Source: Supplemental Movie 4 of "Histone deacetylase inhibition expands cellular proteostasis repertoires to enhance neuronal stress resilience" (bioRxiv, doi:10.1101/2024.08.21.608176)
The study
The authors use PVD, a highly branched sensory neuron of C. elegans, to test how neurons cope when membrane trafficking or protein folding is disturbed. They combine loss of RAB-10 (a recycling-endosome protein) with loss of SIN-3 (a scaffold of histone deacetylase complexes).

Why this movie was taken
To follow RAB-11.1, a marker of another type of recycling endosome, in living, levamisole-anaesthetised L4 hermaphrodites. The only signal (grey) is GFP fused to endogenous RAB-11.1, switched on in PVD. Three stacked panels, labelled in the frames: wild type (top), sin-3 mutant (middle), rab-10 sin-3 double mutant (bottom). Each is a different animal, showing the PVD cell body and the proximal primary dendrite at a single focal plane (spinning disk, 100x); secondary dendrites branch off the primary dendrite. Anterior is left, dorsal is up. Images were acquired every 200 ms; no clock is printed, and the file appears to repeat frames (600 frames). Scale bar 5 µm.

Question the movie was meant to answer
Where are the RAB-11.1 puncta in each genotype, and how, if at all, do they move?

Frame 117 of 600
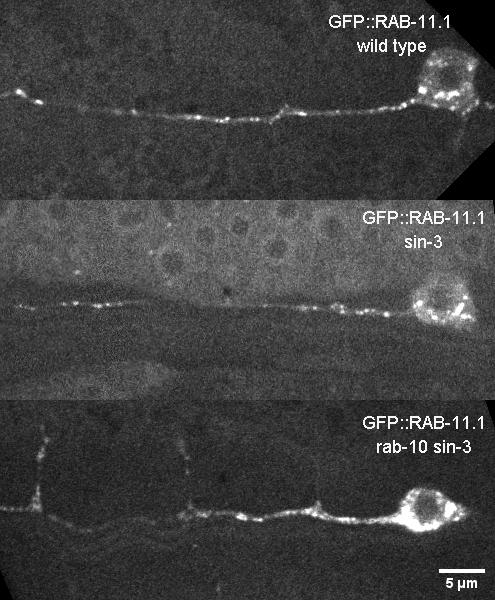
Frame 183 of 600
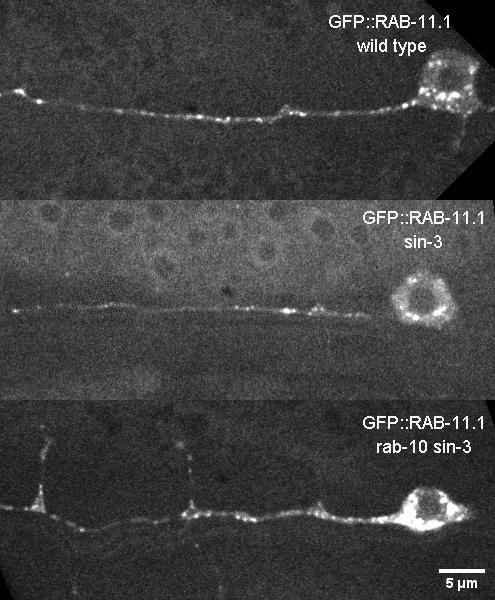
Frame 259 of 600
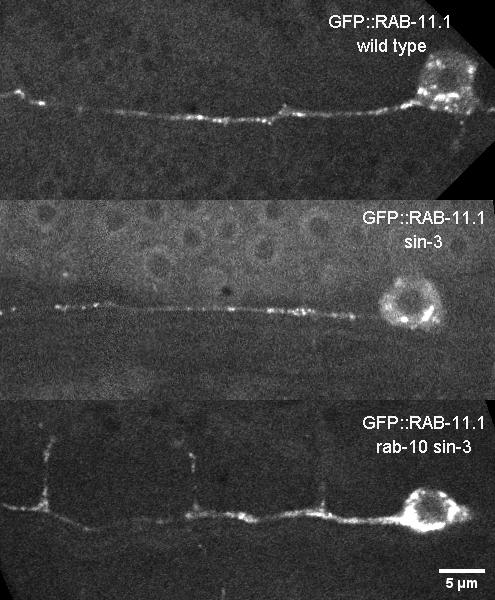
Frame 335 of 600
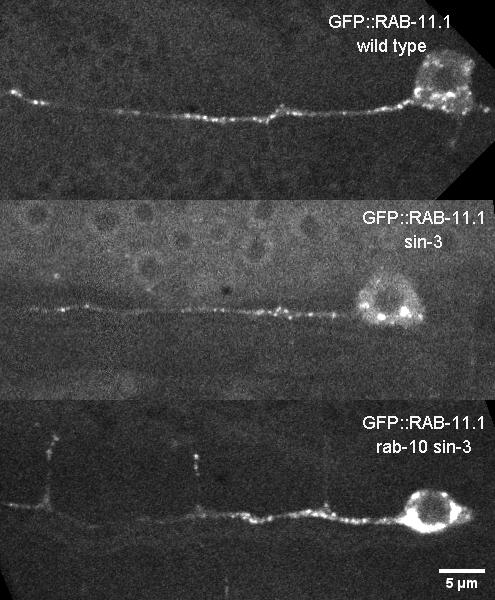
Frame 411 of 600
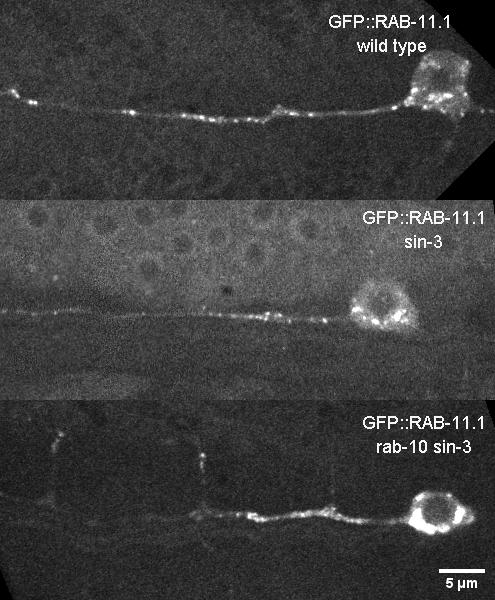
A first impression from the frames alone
RAB-11.1 endosomes repeatedly enter a secondary dendrite in the double mutant and build up a row. Seen: several puncta climb from a nearly stationary base into the branch. Those that stop form a short row (clear at frames 274-335), and puncta are still present there late in the movie. The wild-type stub was passed without visible entry. Inference: without RAB-10 and SIN-3, RAB-11.1 carriers may be routed into branches and take over part of a RAB-10-dependent supply route. There is one animal per genotype and no rab-10 single mutant. The wild-type branch may simply be less well sampled.

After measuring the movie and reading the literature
Recycling endosomes enter a mutant neuron's side branch
In one worm neuron lacking RAB-10 and SIN-3, at least three recycling endosomes ran from the main dendrite up one side branch and joined two already resting there, an effect the authors already report and illustrate with this movie.

PVD is a branched sensory neuron whose recycling endosomes carry receptors that branches need to grow. The first reader saw RAB-11.1 endosomes enter a secondary dendrite of the rab-10 sin-3 neuron and build up a row.

What this movie cannot show comes first. There is one neuron per genotype, no rab-10 single mutant and no cargo marker. The other three movies opened do not show RAB-11.1 in the double mutant.

The entries are real. In one branch, three clear runs leave the base (frames about 122-142, 186-200, 215-230) at 1.3-1.7 µm/s, and a fourth is faint (257-264). Base and resting puncta hold still meanwhile, so drift is not the cause. Two later climbs (about 356 and 430) start from puncta already in the branch. A zoomed kymograph leaves their origin open: a rise at noise level at 320-329 may be an earlier entry.

The build-up is weaker than described. Two puncta occupy the row from frame 1. The first two entries barely change its intensity; the third adds a clear step (4,001 to 5,751). The further rise to 7,794 has no clear matching entry while base and distal signal fall, so focus may contribute. By frame 490 it is 4,388.

Direction differs between branches: the next branch shows no entry and two runs back to the primary dendrite. Two wild-type stems show no credible run with a detector that recovers 8-10 of 10 injected dim runs, although a punctum sits on a third wild-type stub until about frame 100.

The paper already reports this. It describes stable and dynamic RAB-11.1 puncta in most double-mutant secondary dendrites, cites this movie, shows a row in Fig 3e and draws a RAB-11.1 backup route in Fig 3f. Dominant-negative RAB-11.1 removes the rescue.

The open question is SIN-3's role. Fig S4f shows that dominant-negative RAB-11.1 also nearly abolishes the remaining branches of rab-10 single mutants, the rab-10 panel of Fig 3e has no branch in view, RAB-11.1 sits in a rab-10 stub, and rab-10 mutants have DMA-1 vesicles in higher-order dendrites (PMC4578882). My inference is that RAB-10 loss may already permit entry, with SIN-3 loss restoring branches to enter. Imaging RAB-11.1 in surviving distal branches of rab-10 single mutants would decide. What is left as new is event-level detail from one neuron.

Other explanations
1. RAB-10 loss alone permits entry; SIN-3 loss restores branches to enter. For: RAB-11.1DN cuts rab-10 single-mutant branching from roughly 120 to roughly 10 µm per 100 µm (Fig S4f); RAB-11.1 is raised in rab-10 alone (Fig S5d); it sits in 1 of 1 rab-10 stubs; the rab-10 panel of Fig 3e shows no branch; DMA-1 vesicles fill higher-order dendrites of rab-10 mutants (PMC4578882). Against: no direct test of RAB-11.1 movement in long rab-10 branches. About 0.55. 
2. More RAB-11.1 makes more visible events at an equal rate per endosome. For: raised level (Fig S5d). Against: 0 transits in 2 wild-type stems. About 0.3. 
3. Pauses at swellings. For: the membrane marker is beaded in the Fig 3e double-mutant branch, and pause sites pre-exist. Against: puncta move within the row. About 0.35 as a contributor. 
4. Focus or drift. For: late row rise without clear entries, focus jumps. Against: slanted tracks between still landmarks. Below 0.05 for the three entries, about 0.45 for the size of the later build-up. 
5. Wild type undersampled. For: one animal, 2 stems, a punctum on a third stub, unknown scaling. Against: injection test; paper says rare. About 0.15.

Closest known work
Source preprint 10.1101/2024.08.21.608176 (opened): same movie, observation and interpretation. Left as new: only event counts and speeds from one neuron. 
PMC4578882 (opened, passages): nearest other paper. rab-10 and exoc-8 single mutants have numerous DMA-1 vesicles in higher-order dendrites, wild type rarely; dominant-negative RAB-11.1 alone does not alter branching. Different marker, no sin-3, no RAB-11.1 imaging in the passages read. 
PMC4669152 (opened, passages): rab-10 loss shifts branching distally; DMA-1 accumulates in primary and defective secondary branches; no RAB-11 among the passages returned. 
PMC7375809 (search abstract; opened with search words, no match returned): RAB-11 endosomes in the growing primary dendrite tip move with the microtubule organizing centre; not secondary branches. 
PMC9305350 (abstract only): RAB10 promotes receptor recycling from RAB11 endosomes in hepatocytes.

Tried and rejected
Repeated frames: rejected. My first view that both late climbs began as departures from the row: withdrawn for the first after the zoomed kymograph showed a faint possible entry at 320-329. Image registration of the double-mutant panel failed on the fixed label; replaced by branch tracking. Late detector hits (521, 552, 569) coincide with whole-branch shifts. Left double-mutant branch: focus changes, not counted. sin-3: no branch in plane. Movie 2 opened as a further double-mutant control, but it has no RAB-11.1.

